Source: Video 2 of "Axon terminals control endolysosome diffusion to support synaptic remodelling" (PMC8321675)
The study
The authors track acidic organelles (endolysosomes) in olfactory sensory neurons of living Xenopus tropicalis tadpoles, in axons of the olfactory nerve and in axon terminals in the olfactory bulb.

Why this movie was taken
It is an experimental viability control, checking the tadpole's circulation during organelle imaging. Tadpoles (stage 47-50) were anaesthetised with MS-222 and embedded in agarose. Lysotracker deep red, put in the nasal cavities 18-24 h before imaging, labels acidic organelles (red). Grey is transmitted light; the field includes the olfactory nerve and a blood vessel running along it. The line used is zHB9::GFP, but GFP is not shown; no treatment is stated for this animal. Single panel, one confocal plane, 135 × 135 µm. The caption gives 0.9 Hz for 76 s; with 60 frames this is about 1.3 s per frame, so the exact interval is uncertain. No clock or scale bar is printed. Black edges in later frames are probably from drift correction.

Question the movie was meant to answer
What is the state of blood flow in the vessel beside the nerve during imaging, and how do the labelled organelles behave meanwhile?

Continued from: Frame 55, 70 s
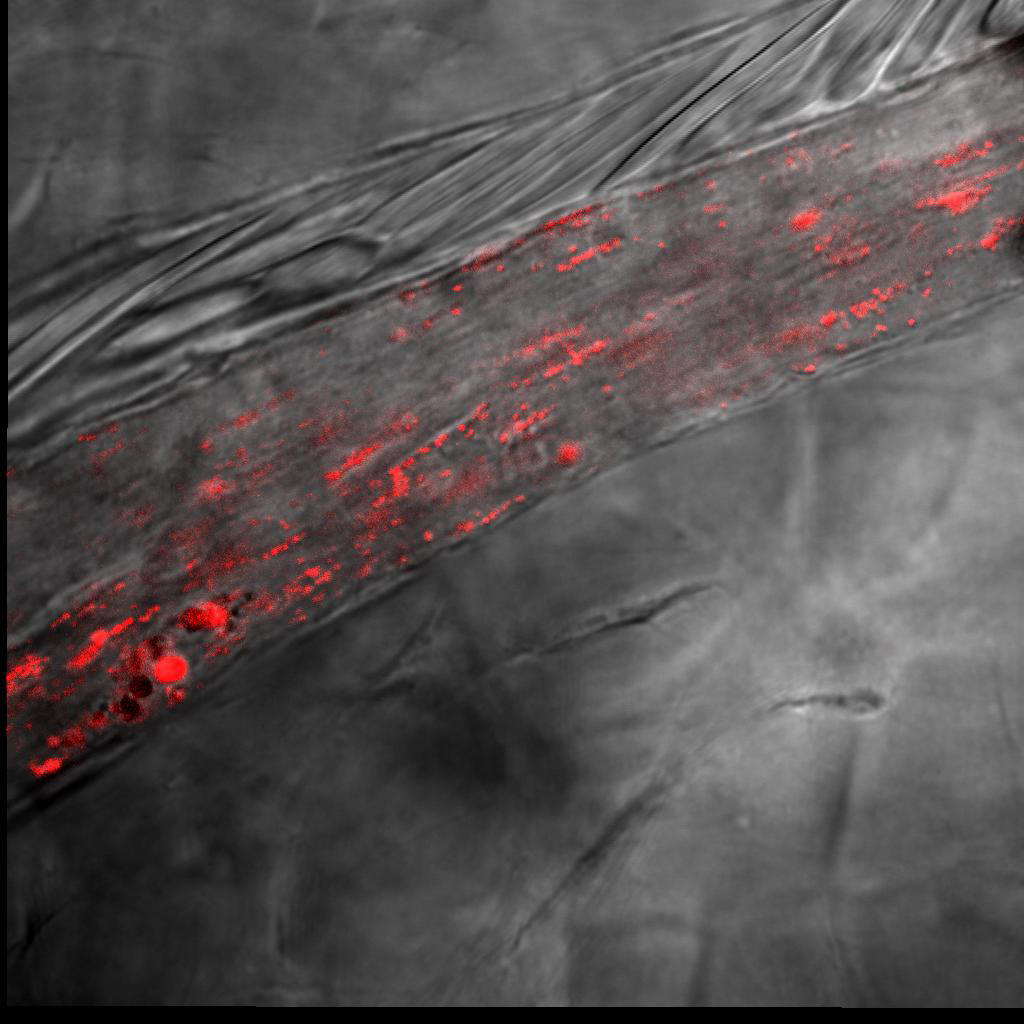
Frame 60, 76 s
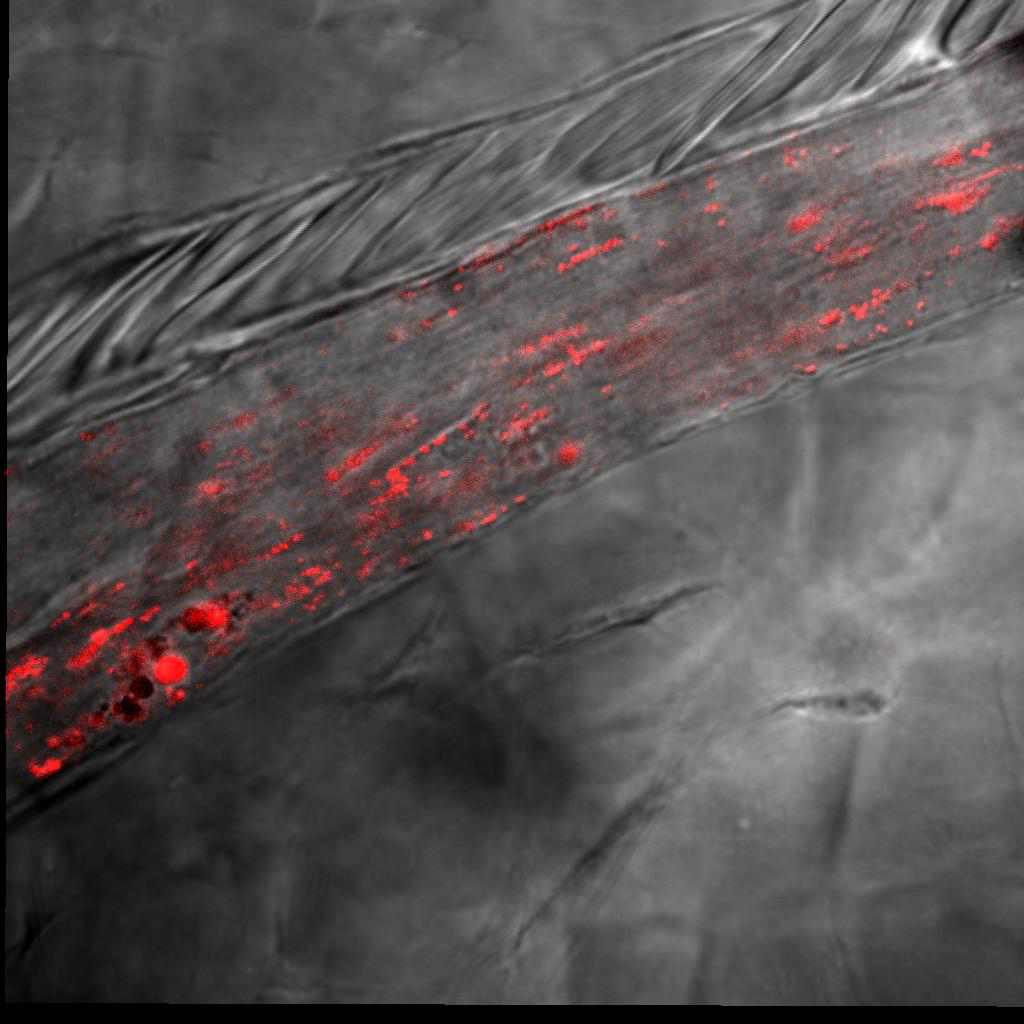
The heart is probably still pumping at the end of the recording, since red cells keep passing the nerve in changing patterns and no standstill appears. Rounded bodies at one end of the vessel at 72 s, probably slow-moving cells, coexist with drawn-out streaks elsewhere in the same scan. At 75 s the opposite end looks almost free of streaks, and by 76 s dense, curved streaks fill it. That contrast fits a plasma-rich gap followed by crowded cells, so uneven red cell spacing probably adds to any heartbeat pulsing, although very fast flow could also blur cells away. The streaks at 76 s lean more than 20° from the vessel axis, the steepest so far, which fits flow that has slowed since the start without stopping.

Most axonal endolysosomes still hold dye and position. A punctum at the border away from the vessel, close to the large bodies, runs about 3 µm along the nerve, and the bright punctum farther along that border continues by about 2 µm. Over 76 s perfusion persists, organelles stay acidic and a minority keeps moving both ways along the axons, all of which supports viability. Blood flow alone does not measure axonal oxygen, however, and no organelle is seen to cross the whole field.

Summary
Olfactory sensory axons keep endolysosomes acidic with ATP-driven pumps and move them with ATP-driven motors, so the nerve depends on continued energy supply, normally supported by circulation. Blood flow in the neighbouring vessel is seen as red cell streaks that rearrange completely at every sampled moment between 0 and 76 s, while the vessel walls stay in place. The streaks lean progressively away from the vessel axis, from about 6° in the first seconds to about 18° in the last, and compact or oval cell shapes become more frequent, which fits flow that slows but never stops. Changing speed and uneven cell spacing probably both contribute to the differences between scans.

Most endolysosomes stay acidic and near their starting positions: over any ten seconds about nine in ten of the puncta that can be followed move less than a micrometre. A minority travels several micrometres along the nerve, in both directions and with pauses and reversals, mostly at 0.3 to 0.5 µm/s and once at about 1.3 µm/s. The beaded row nearest the vessel is clear through 39 s and hazy by 76 s, while other puncta sharpen, structures outside the nerve change focus, and total Lysotracker signal rises slightly. Focus drift is therefore likelier than lost acidity.

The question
The movie clearly shows that blood keeps flowing beside the nerve: the pattern in the lumen is new at every sampled moment, and none shows a standstill. Stops shorter than a frame could be missed. Pulsatility is plausible from the mixed patterns at 39, 63 and 72 s, but no regular rhythm emerges across the recording, so heart rate is not available. The sense of the streak tilt indicates that cells move the same way as the scan advances. If the scan is a conventional one-way sweep filling each frame interval, blood runs toward the end of the vessel beside the large bodies, at roughly 200 µm/s early and 100 µm/s or less late; the scan settings are not given, so these are rough.

The organelle question is largely answered. Most endolysosomes retain Lysotracker and remain in place, while a few make directed runs of about 3 to 10 µm within the field; none is seen to cross it. Another olfactory nerve recording of the same study shows the same mixture. This supports viability, but oxygen was not measured, and without an interrupted-flow comparison the movie cannot show that organelle behaviour depends on circulation. Younger X. tropicalis tadpoles can live on diffused oxygen without a heartbeat (PMC2786259), so the dependence cannot be assumed.

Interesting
Red cell flow appears to fall by about half during 76 s. Scanning along with moving cells stretches them, and slower cells are stretched less (PMC6610068), which would make streaks shorter and steeper as seen. The moving stream keeps its width, so a shift of the focal plane toward the vessel edge is unlikely to account for all of it, though focus does drift. Anaesthesia, agarose pressure or a change in local vessel tone could slow flow; confidence in slowing is moderate and in cause low. Fast line scans along the vessel with heart recording would measure it.

Large Lysotracker-positive bodies, some about 5 µm across, lie beside dark granules inside the nerve and shift by only about a micrometre. They may belong to phagocytes digesting axonal or pigment debris; a few macrophages do populate the olfactory nerve of Xenopus larvae (PMC12320965). Confidence is moderate that they are not ordinary axonal cargo, and low on cell type. Macrophage markers and electron microscopy would test this.

Endolysosomes in one row stay put while others nearby pass in opposite directions. The still ones may be tethered or paused along single axons while motors carry the rest; confidence is moderate, given focus drift and slow sampling, which would miss the fastest runs. Sparse axon labelling, faster volume imaging and motor or microtubule perturbation could distinguish these.

